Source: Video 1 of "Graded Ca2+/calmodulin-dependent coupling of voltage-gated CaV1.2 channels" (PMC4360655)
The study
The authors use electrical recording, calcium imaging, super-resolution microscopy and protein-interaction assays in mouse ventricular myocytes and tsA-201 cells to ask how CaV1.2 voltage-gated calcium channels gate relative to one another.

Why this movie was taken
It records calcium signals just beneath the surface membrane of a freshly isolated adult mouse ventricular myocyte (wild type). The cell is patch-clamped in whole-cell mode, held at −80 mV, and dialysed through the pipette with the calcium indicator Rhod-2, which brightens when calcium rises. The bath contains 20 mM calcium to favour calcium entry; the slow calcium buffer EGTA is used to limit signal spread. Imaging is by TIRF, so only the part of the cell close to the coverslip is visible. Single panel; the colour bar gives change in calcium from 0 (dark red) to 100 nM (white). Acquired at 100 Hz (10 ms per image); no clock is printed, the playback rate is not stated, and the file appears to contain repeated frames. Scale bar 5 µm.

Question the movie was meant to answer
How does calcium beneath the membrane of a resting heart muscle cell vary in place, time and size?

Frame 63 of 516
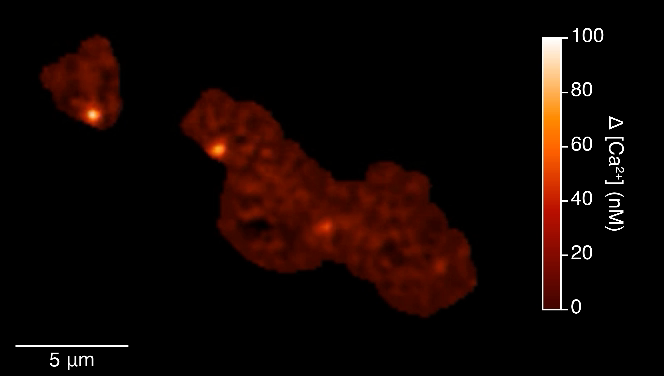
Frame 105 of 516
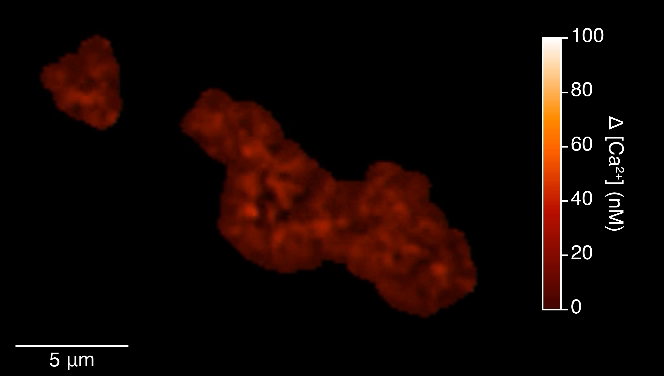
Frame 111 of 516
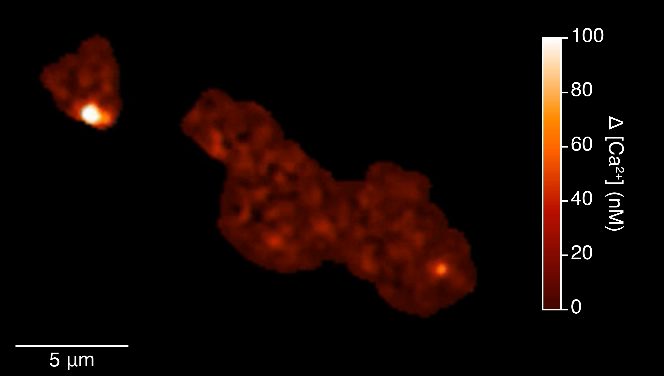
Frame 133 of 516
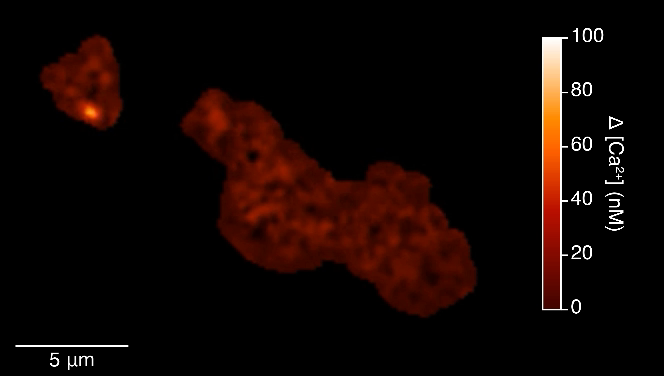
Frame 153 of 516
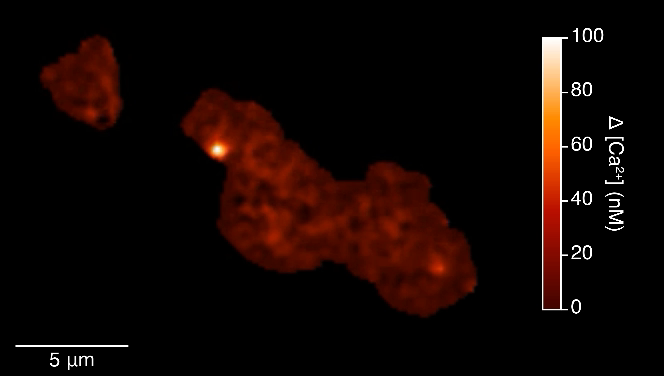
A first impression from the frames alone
Calcium entry comes in long bouts, as if one strong entry primes a site for more. Seen: the small footprint is nearly silent for about 60 frames, fires at about 85–90 nM at frame 63, first exceeds 100 nM at 87–89, then refires repeatedly within about 20 frames and stays mostly above 100 nM from about 175 to 224. The mid-footprint follows a similar path: weak flickers at 162–206, then a bout of about 80 frames (229–308). Known: calcium and calmodulin can either inactivate or facilitate CaV1.2. Inference: entry may leave a cluster in a more openable, perhaps physically coupled, state that outlasts the calcium signal, since reopenings follow images in which calcium has fallen to the mottle. Slow modal gating of single channels, or a drifting opening probability, could give the same clustering.

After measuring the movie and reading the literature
Calcium entry sites fire in long bouts
In one resting heart cell, four of five active spots let calcium in during bouts lasting from a fifth of a second to over a second, a pattern the source paper already plots, but the movie cannot show whether one strong entry primes the next.

What the movie cannot show comes first: it contains no barium, buffer or calmodulin test, and no within-trace test I ran separates priming from slow drift. The cause is therefore untested.

The first reader is right about what is visible. In one voltage-clamped heart cell, calcium enters at fixed spots, and 4 of 5 active spots fire in bouts of 20 frames or more. After decoding the colour scale and estimating clipped peaks from their skirts, the small footprint has one frame above 40 nM in its first 61, flares to about 81 nM at frame 63 and 156 nM at frame 87, and exceeds 100 nM for 94% of frames 175-224. The mid-footprint flickers weakly at 162-206, then never drops below 64 nM from 229 to 308. Between bouts the small footprint returns to background, and quiet membrane stays below about 23 nM. Sites do not move or flash together.

The clustering exceeds chance: open runs are too variable for a memoryless process at 4 of 4 sites, gaps at 3 of 4, and a one-step Markov chain fails at 3 of 4.

Does one strong entry prime a site? Bigger events are followed by shorter gaps at 4 of 4 sites, and more so forwards than backwards in time. This looks like priming, but simulated priming reproduces the forward-backward difference no better than simulated drift, and it vanishes when event integral is used. Reopening within five frames follows 22 of 25 large and 46 of 65 small events (p=0.11). The mid-footprint bout grows out of weak events, the small footprint's largest bout ends in 33 nearly quiet frames, and at bout level the mid-footprint goes the opposite way. Slow calcium-independent gating is at least as likely, and store release is not excluded by the Methods.

Neither part is new. Figure 1D plots these sites, though only one of four active traces aligns convincingly with the movie. The paper's own claim is that incoming calcium, through calmodulin, couples channels and leaves them 'primed' after the current ends, supported by FRET, facilitation, barium and calmodulin controls. Video 2 shows clustered events at 4 of 5 measured sites after depolarization and none at 2 before, in a different cell type. What remains open is whether spontaneous entry at rest primes its own site. The finding is sound as seen, largely explained already, and of low interest.

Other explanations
1. Calcium-independent modal gating or drifting opening probability (about 60%): explains slow changes and gradual growth at c and e. Simulated drift gives mean size-gap rho -0.20, observed -0.30 (9th percentile); not rejected. Against it: the forward-minus-backward peak difference (1st percentile), uncorrected.
2. Calcium-dependent priming/coupling (about 25%): simulated priming gives -0.09 to -0.38 by strength, spanning the observed value; not rejected either.
3. SR calcium release sustaining events (about 10%): no SR blocker is named in the sparklet Methods, whereas a related study uses thapsigargin. Against: fixed width (sigma about 7 px, about 0.3 um), EGTA, and amplitudes the authors read as multiples of about 37 nM. Not excluded.
4. Artefact (focus, motion, display) (<5%): sites change independently, controls stay flat, positions are stable. Saturation hides amplitude, not timing.

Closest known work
Nearest: PMC4360655 (source, opened): same movie, same sites plotted, same primed-state idea; differs only in having no event-history test on resting sparklets. 
PMC4869912 (opened, passages): CaV1.3S sparklets, persistent activity after depolarization, calmodulin-dependent coupling; different channel and cells. 
PMC6407617 (opened, passages): CaV1.2 sparklets in tsA-201 cells modelled as a first-order Markov chain; cites 'stuttering persistent' sparklets (Navedo 2008, not opened); no history test in the passages read. 
PMC3974850 (opened, passages): L-type sparklets in bladder muscle; persistent sparklets found only in its references. 
PMC5014102 (abstract only): hierarchical Markov models of modal gating. 
Left as new: only an undecided within-trace history test on 4 sites.

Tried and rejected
Activity after minus before an event, as a test of priming: against IAAFT surrogates, a at 33 frames (p=0.03) and e at 15 frames (p=0.002) look asymmetric, b and c do not. With event integral the sites give +0.38, -0.47, -0.20, +0.14; simulated priming and drift both give about 0, so it has no power (that script stopped before its pooled comparison, completed with gap statistics).
Pooled gap statistics with positive control: event-size correlation detects priming over this drift model with power 0.00, 0.12 and 0.81 for three priming strengths; forward-minus-backward differences have power 0.05-0.09. Neither decides.
Bout-level peak against next gap: no consistent sign; site c goes opposite to priming (rho +0.61, p=0.03, uncorrected).
Third-order irreversibility: a at 3 frames and c at 10 frames only, 2 of 16 tests at p<=0.01.
Inter-site synchrony: c-e levels correlate 0.36 (p=0.024), c-f -0.35, but frame differences give -0.01 and -0.11; fits slow trends; a-c difference 0.09 (p=0.018) is uncorrected over 10 pairs.
First colour decode was replaced because low values fell below the bar floor.

